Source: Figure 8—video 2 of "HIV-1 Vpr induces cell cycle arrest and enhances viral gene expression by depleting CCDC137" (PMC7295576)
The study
The authors look for host proteins targeted by Vpr, an HIV-1 accessory protein, and test how Vpr and its targets affect infected cells and viral gene expression, in cell lines and in primary human cells.

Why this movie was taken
It compares infection with and without Vpr in living primary human macrophages from one blood donor (donor #2; a companion movie shows donor #1). Macrophages were isolated by plastic adherence and differentiated with GM-CSF. Upper row: V1/δ-Vpr, a minimal HIV-1 genome with Vpr deleted. Lower row: V1/HA-Vpr, the same genome encoding HA-tagged Vpr. Both lack functional Gag, Pol, Vif, Vpu and Env, and carry GFP in place of Nef, expressed from the viral LTR, so GFP reports viral gene expression in infected cells. Columns: phase contrast (left; the methods mention DIC filters), GFP (green, centre), overlay (right). Imaging began 24 h after infection, one image every 30 min for 60 h. Each image is repeated about six times in the file. No scale or clock is given.

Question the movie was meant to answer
How does viral GFP reporter expression in macrophages compare over time between virus without Vpr and virus with Vpr?

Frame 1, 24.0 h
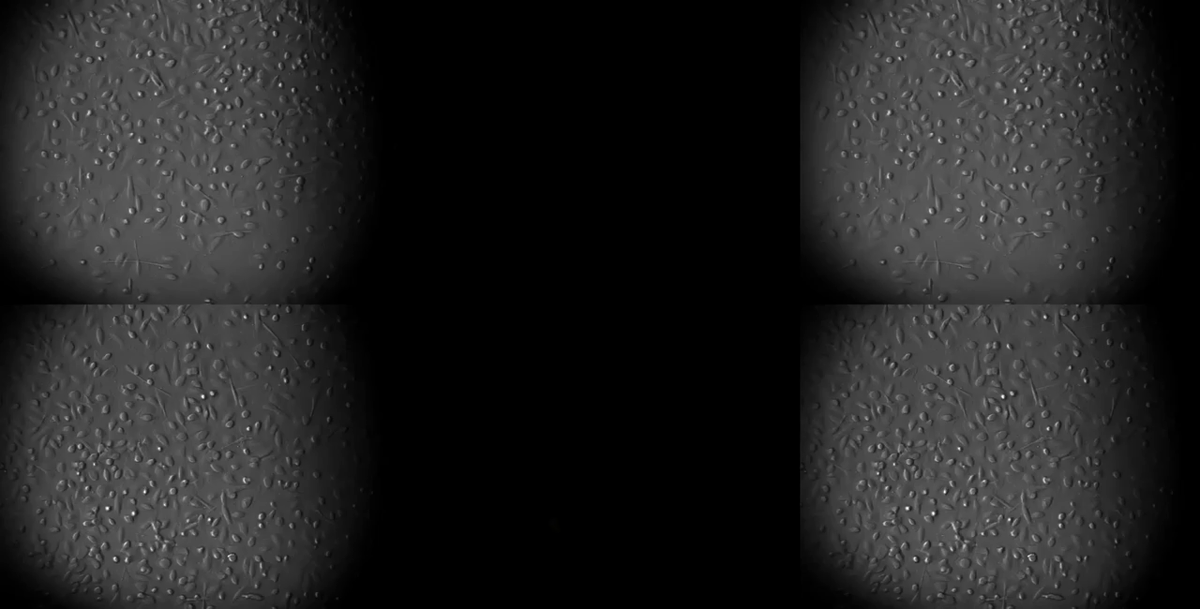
Primary human macrophages are hosting a single-round HIV-1 infection that, at 24 h, has produced almost no detectable viral protein. Both cultures hold many adherent cells, some rounded and others spread or spindle-shaped, a typical mix for GM-CSF-differentiated macrophages, with no obvious difference in health between them.

In HIV-1 infection generally, the viral RNA is reverse transcribed, the DNA integrates into a chromosome, and the LTR then drives transcription, which Tat amplifies. Macrophages rarely divide and keep dNTPs low, partly through SAMHD1, so these steps are slow. Because GFP sits in the Nef position, it should appear early once the LTR fires. Without functional Gag, Pol and Env, infected cells cannot make new infectious virus, so later GFP should report the original infections switching on.

Vpr is known to act as an adaptor, bringing host proteins to the DCAF1–DDB1–CUL4 ubiquitin ligase for destruction. The experiment asks whether that removes a brake on viral expression in these cells.

GFP is undetectable without Vpr; with Vpr, one barely visible patch may be a first expressing cell, though autofluorescence could explain it. Darkness here cannot distinguish uninfected cells from those carrying silent or not-yet-integrated viral DNA.

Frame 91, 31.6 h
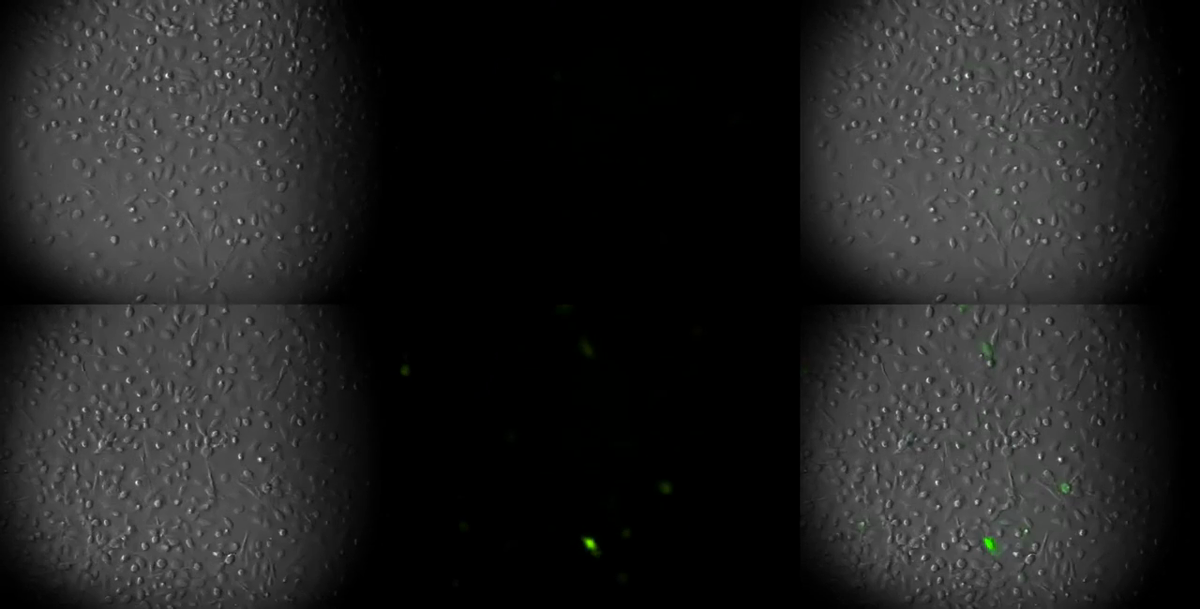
Macrophages carrying the Vpr-encoding virus are starting to express viral genes, one cell at a time. The doubtful patch at 24 h was very probably a real infected cell: its GFP climbs continuously to become by far the brightest in the culture, while the cell crawls and changes shape, so high expression has not visibly harmed it yet. Such a steady climb fits stable GFP accumulating as Tat amplifies LTR transcription, though Tat itself is not seen.

From about 27 h, other cells light up faintly one after another, and by 31.6 h about nine are detectable and five clear. Their staggered onset probably reflects cell-to-cell differences in reverse transcription, integration or provirus activity, since this virus cannot spread.

Without Vpr, similarly motile macrophages stay almost dark, with only traces at the detection limit. This early gap fits Vpr relieving a block to expression, but with so few positive cells, unequal infection could also contribute.

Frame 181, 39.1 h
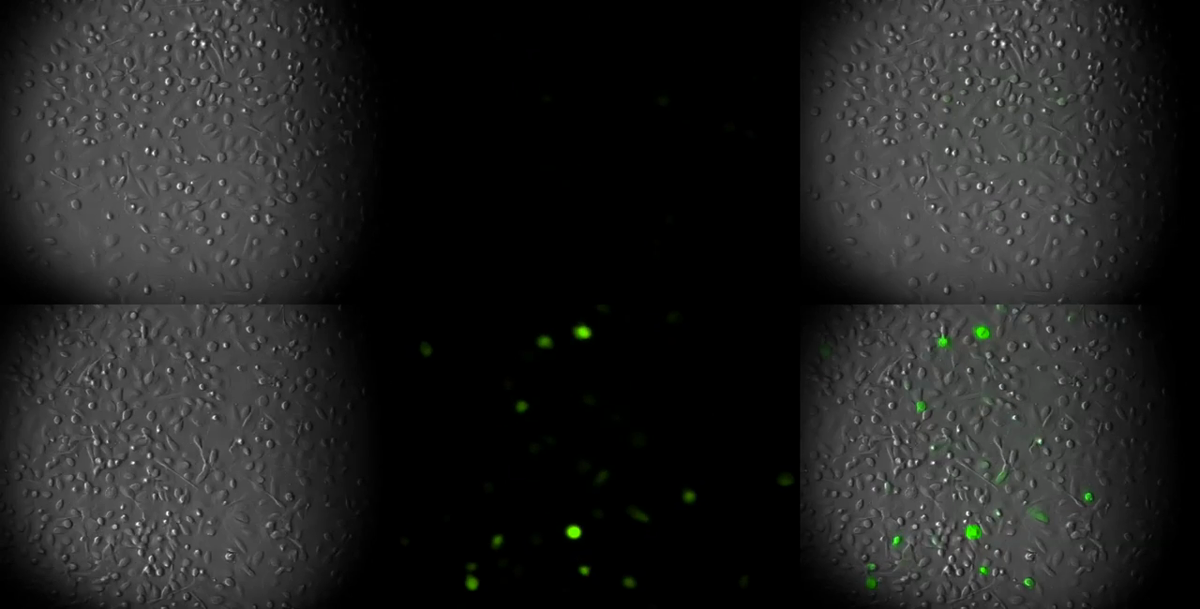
Viral expression is now broadening and deepening in the macrophages infected with Vpr-encoding virus. About fifteen are clearly GFP-positive, up from roughly five, with fainter ones still emerging. Individual cells brighten over hours: one near the top of the culture goes from a faint smear to second brightest. Since this virus cannot spread, the new positives are probably original infections crossing the detection threshold as LTR output and stable GFP build up.

The brightest macrophage stops extending processes, rounds up by about 35 h and stays round. It keeps its GFP, so its membrane is probably intact. Rounding thickens the cell and can itself raise apparent brightness; whether it reflects Vpr-induced stress or arrest, or ordinary shape change, is unclear. An early positive near the culture's left margin fades to about a quarter at 35 h but recovers within two hours, so that dip was focus or shape rather than lysis. It then disappears between 37.1 and 37.6 h beside another positive, which it may have joined; detachment or lysis is also possible.

Without Vpr, macrophages look similarly healthy, yet the few visible traces remain very dim. Low brightness as well as low number favours weak expression per infected cell, though unequal infection is not excluded.

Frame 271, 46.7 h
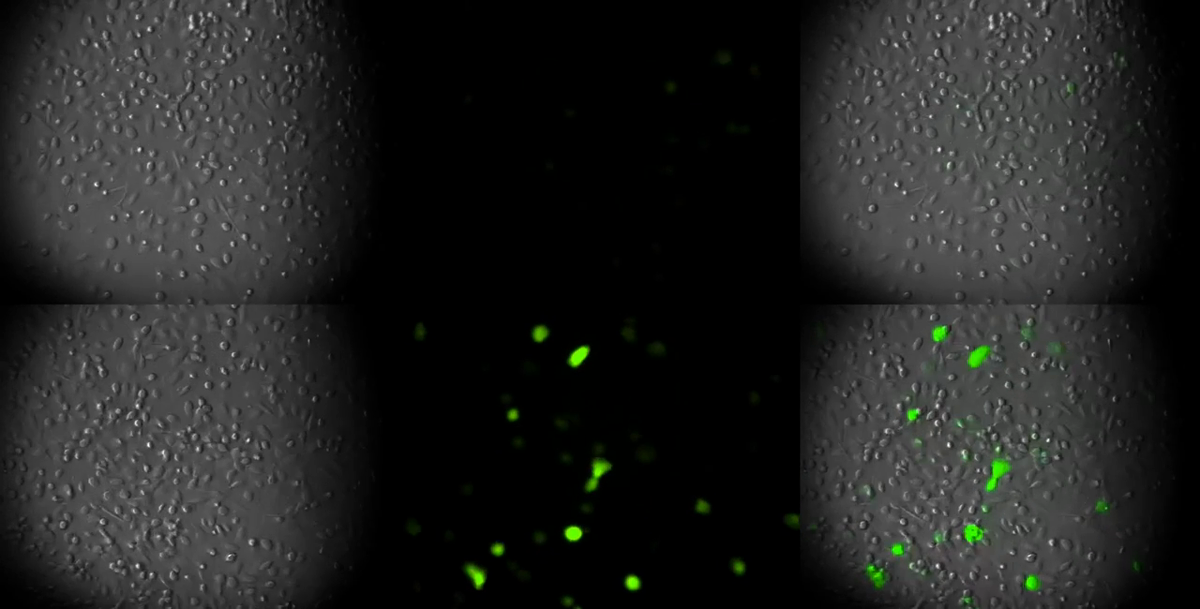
Viral expression keeps rising in individual macrophages infected with the Vpr-encoding virus, as the provirus probably goes on transcribing and stable GFP accumulates. Several cells that were moderate at 39 h are now bright, including one near the lower edge, while another tier of very faint cells is emerging, consistent with slow infections still crossing threshold.

High expressers are not uniformly incapacitated: the bright macrophage near the top elongates and crawls, whereas the one that rounded by 35 h stays round and bright. Its GFP retention for over 11 h argues against prompt lysis. Two dimmer positive cells crawl together by about 42 h, overlap, and end as a brighter two-lobed patch. Contact or overlap is likeliest; Env-driven fusion is not expected from this virus.

Without Vpr, a few dim macrophages are now clearer, so some infected cells do express GFP, but late and weakly. This strengthens the case for restrained expression per cell, though unequal infection could still add to the difference in number.

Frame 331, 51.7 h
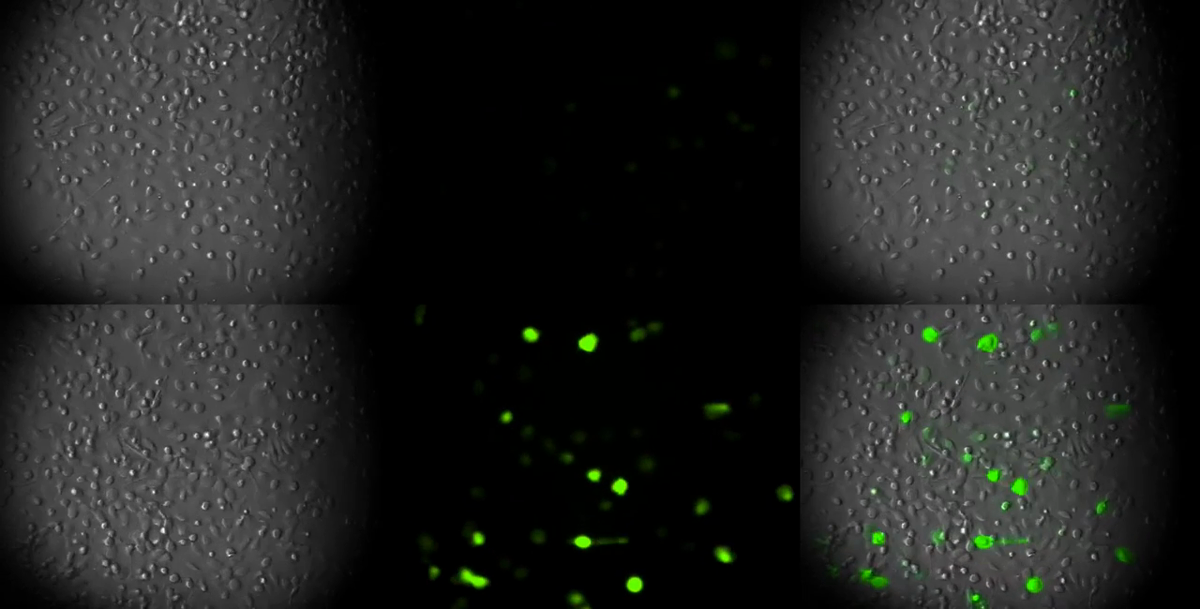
Macrophages expressing the Vpr-encoding virus keep accumulating GFP while remaining motile. A cell toward the right rises from barely visible to clearly positive and elongated within about 4 h, the steep rise expected if Tat feedback has engaged its LTR. More very faint cells also emerge.

The two touching cells pull apart by about 48 h and move off separately, each still bright. That rules out stable fusion and shows that their brightening was not just overlap.

The bright, long-rounded macrophage near the lower centre sends out short projections from about 48 h. By 51.7 h it has a thin, GFP-filled process several cell-widths long. Assuming it is the cell that rounded by 35 h, its rounding was reversible rather than terminal. A trailing tail is possible, but its body barely moves. Meanwhile the bright macrophage near the top becomes compact, so shape and expression level are not tightly linked.

Without Vpr, macrophages stay mobile but only a few are dim positives, one slightly clearer. Five more hours have not closed the gap, making simple delay a less complete explanation.

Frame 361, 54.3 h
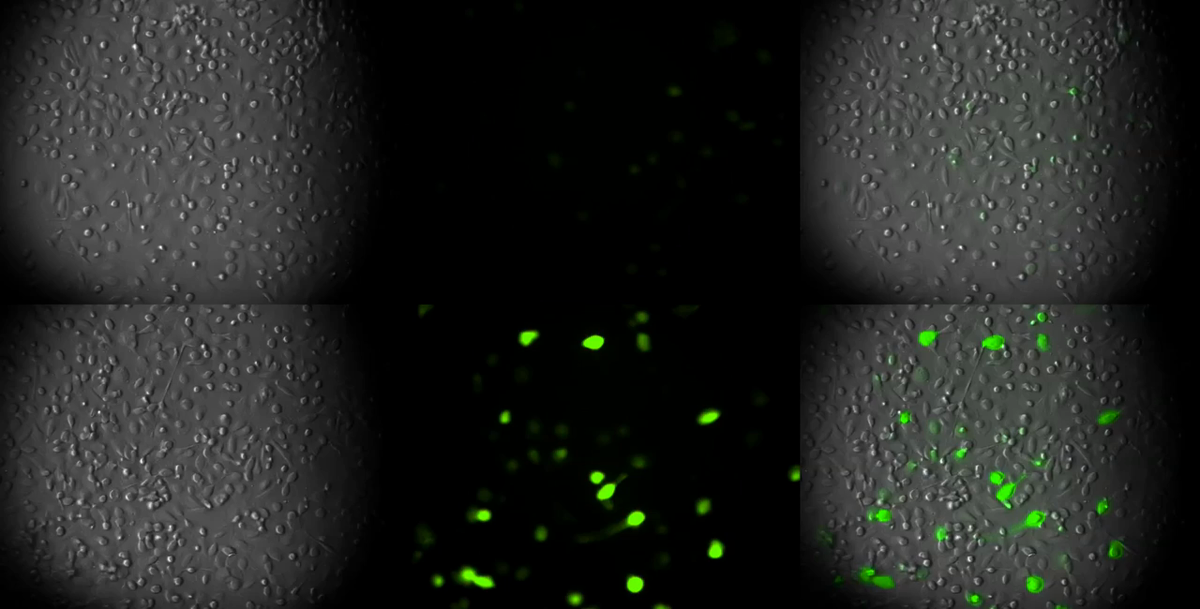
A macrophage expressing high levels of virus-encoded GFP now completes a full migration step, so strong viral expression has not disabled its motility machinery. Its long process at 51.7 h was a leading extension. From about 52.2 to 53.8 h the body moves several cell-widths along the same path, and the process ahead shortens as a thin GFP-filled tail appears behind. Probably actin-driven protrusion and adhesion set the direction, then actomyosin contraction pulled the body forward while the rear lagged. This settles the earlier doubt about a trailing tail and, if identity was kept, shows that the rounded state was reversible.

Nearby, a bright macrophage moves up against another and extends a short process by 53.8 h; contact alone does not indicate fusion. The elongated cell toward the right becomes compact and brighter, partly perhaps through thickening.

Without Vpr, faint positives become more numerous, about twenty by 54.3 h against eleven at 51.7 h. A step in the field background at 54.3 h may help reveal some of them. All remain far dimmer than the strong Vpr expressers, so the gap in brightness persists while the gap in number starts to narrow.

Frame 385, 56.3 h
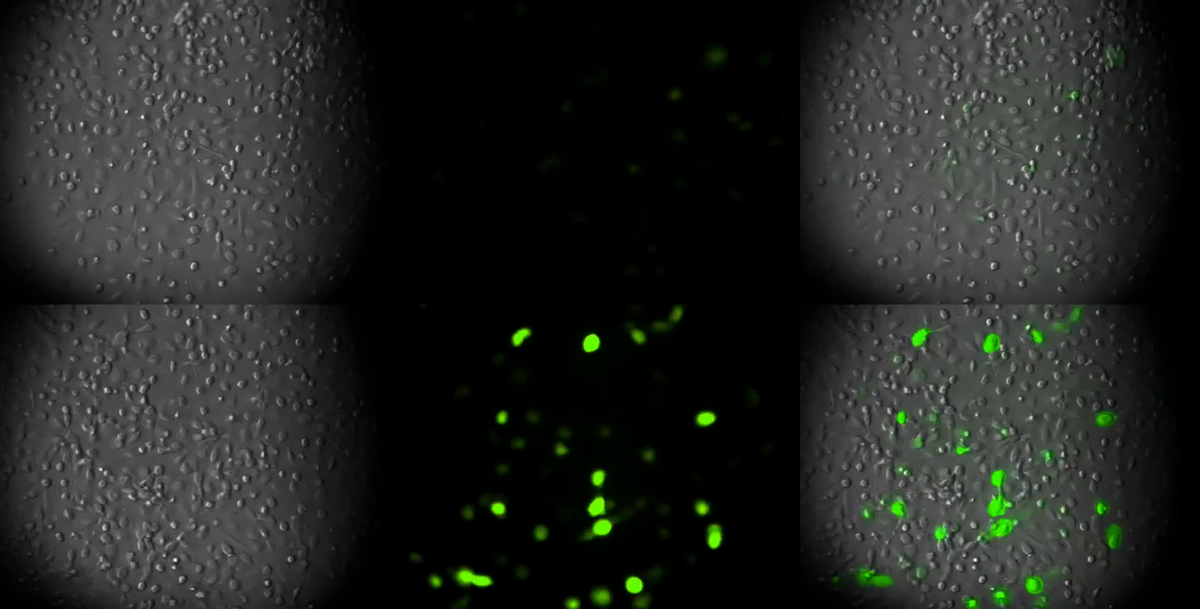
A macrophage with high virus-encoded GFP reverses direction, so its front–rear polarity is still flexible despite strong viral expression. Its body stays put until about 55.3 h, then by 55.9 h shifts roughly two cell-widths back along the process behind it, leaving a faint strand on the side it vacated. The earlier label of "tail" was therefore too simple: that process probably stayed adherent and became the new front, with actomyosin contraction pulling the body along it.

The reversal brings the cell against another bright macrophage, which is itself pulling away from its former neighbour. All three bodies remain distinct, again giving no sign of fusion. Positive cells also crawl into and out of view at the edges, so small changes in count need not be new expression.

Without Vpr, a positive toward the upper right turns from broad and diffuse at 54.3 h to compact and bright at 56.3 h. It has been visible since about 46.7 h and was briefly compact at 53.7 h too, so this swing is better read as shape or focus than as its LTR switching on. A newer faint pair emerges near the culture's centre. All stay far dimmer than the strong Vpr expressers.

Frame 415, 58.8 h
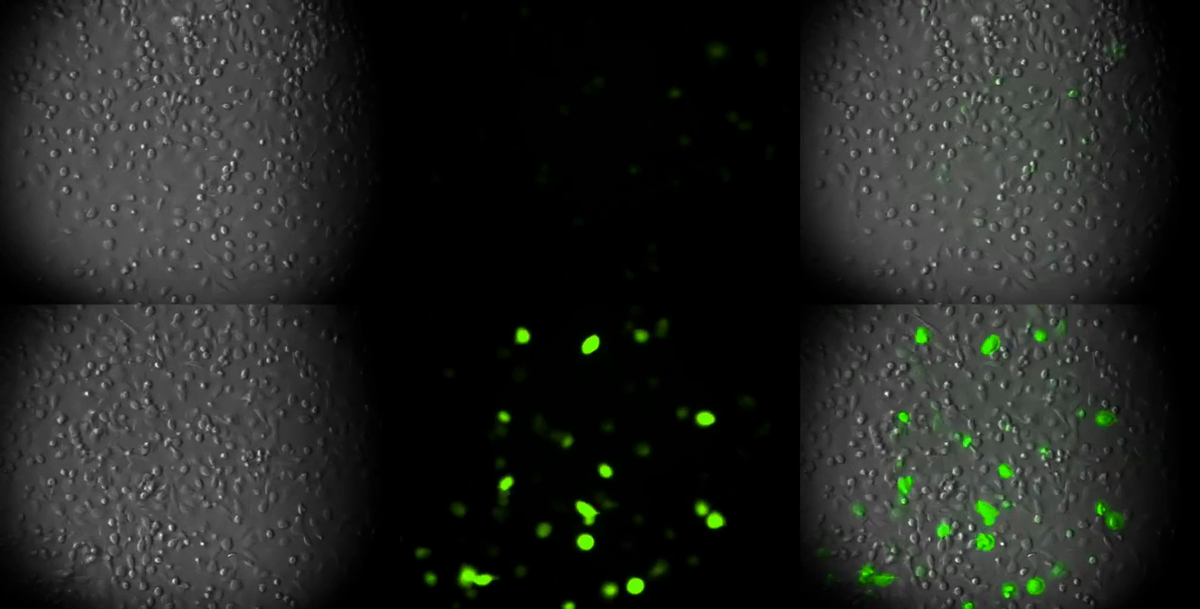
Macrophages expressing high levels of virus-encoded GFP are mainly remodelling their shape and adhesion now, with little further rise in viral expression. The cell that reversed direction keeps thin processes on both sides until about 57.1 h, then loses them by about 57.5 h, becomes round and parts from its bright neighbour. Loss within roughly half an hour suggests adhesions let go and actomyosin contraction pulled the processes in, though thin strands could also have dropped out of focus. Its GFP stays bright, so the membrane is probably intact: this looks like a second reversible rounding rather than death, though it has not yet re-spread.

The neighbour changes the opposite way, spreading into a wedge by about 57.9 h. Another positive cell crawls away from two dimmer positives it had partly covered. They are already separate bodies by 58.3 h, so the faint strand behind it at 58.8 h is probably those cells rather than a trailing tail.

The brightest cells exceed the display range, hiding further GFP accumulation. Without Vpr, about twenty positives are detectable and nearly all are dim. The upper-right one does not climb steeply, but the faint central pair brightens slowly.

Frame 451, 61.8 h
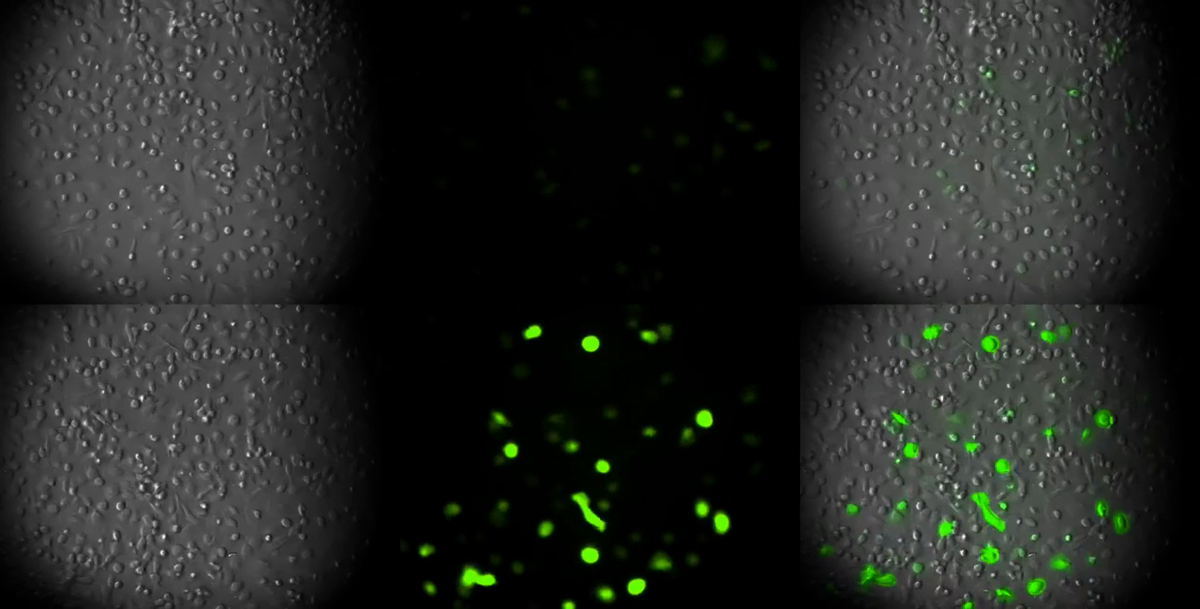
A macrophage with high virus-encoded GFP is stretching at both ends. The wedge-shaped neighbour from the last note lengthens steadily from 59.3 h into a bent spindle, with a widened end by 61.8 h, while its centre barely moves. Two protrusive ends probably pull against each other through adhesions, so it polarises without migrating. The cell beside it stays round and bright for more than 4 h after losing its processes, drifting slightly away; retained GFP still argues against lysis, but recovery is not yet shown.

Another bright macrophage crawls steadily toward its upper neighbour. The two dim positives behind it stay in place, and it passes over a third, which reappears beside it by 61.8 h, so these are cells it has crawled past rather than its own retracting tail. Viral expression has not fully plateaued, since a faint cell near the lower right becomes clearly positive by 61.8 h, although spreading or focus may contribute.

Without Vpr, about 24 positives are detectable, and the one near the centre roughly doubles its GFP over these three hours, a slow late activation. None approaches the strong expressers, so expression there still looks restrained.

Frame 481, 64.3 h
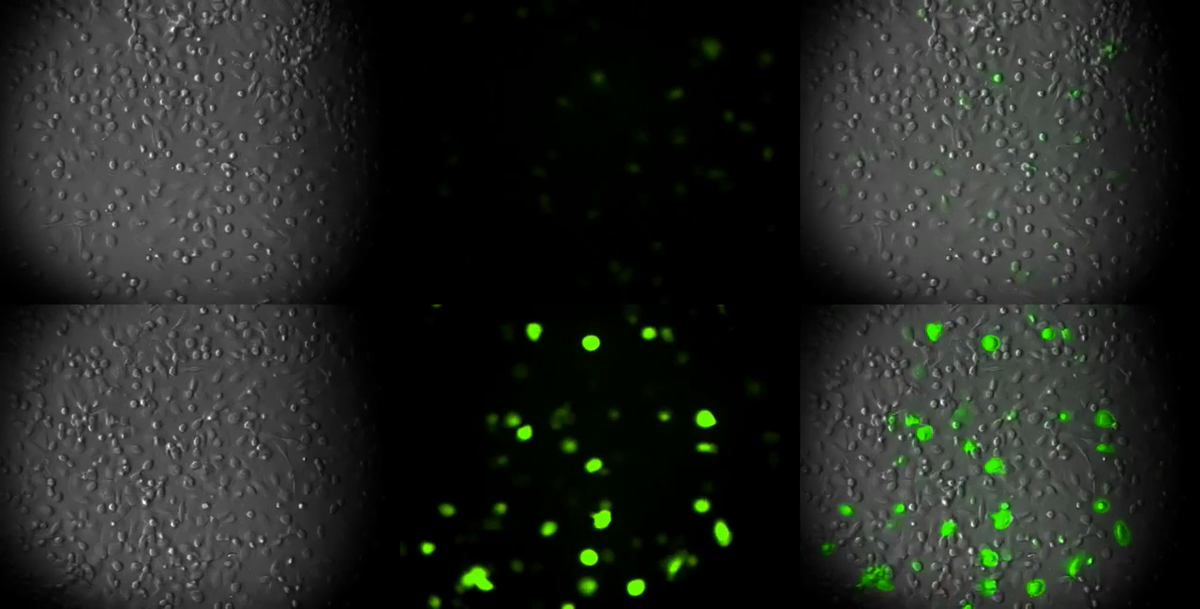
A strongly expressing macrophage breaks its two-ended tug-of-war and pulls itself into one compact body. The bent spindle is still stretched at 62.2 h, but by 63.1 h most of its GFP-filled cytoplasm has gathered at the lower end. The other arm thins, shortens and is nearly absorbed by 64.3 h. The lower end probably kept the stronger adhesions while actomyosin contraction drew in the losing arm. The body settles near that end, so this is rear retraction with only a small net step. The round cell below it has stayed bright but has not re-spread for nearly 7 h.

Elsewhere, a bright macrophage reaches its upper neighbour, where one elongated GFP patch resolves into two. Overlapping cells separating is likelier than division, since macrophages seldom divide and Vpr is known to cause G2 arrest.

Without Vpr, the macrophage near the centre keeps climbing, with roughly 1.7 times the GFP it had at 61.8 h, and about 30 positives are now detectable, though a brief rise in field background helps show the faintest. That number matches the Vpr culture at 39 h, but far fewer are bright, so simple delay does not explain the whole gap.

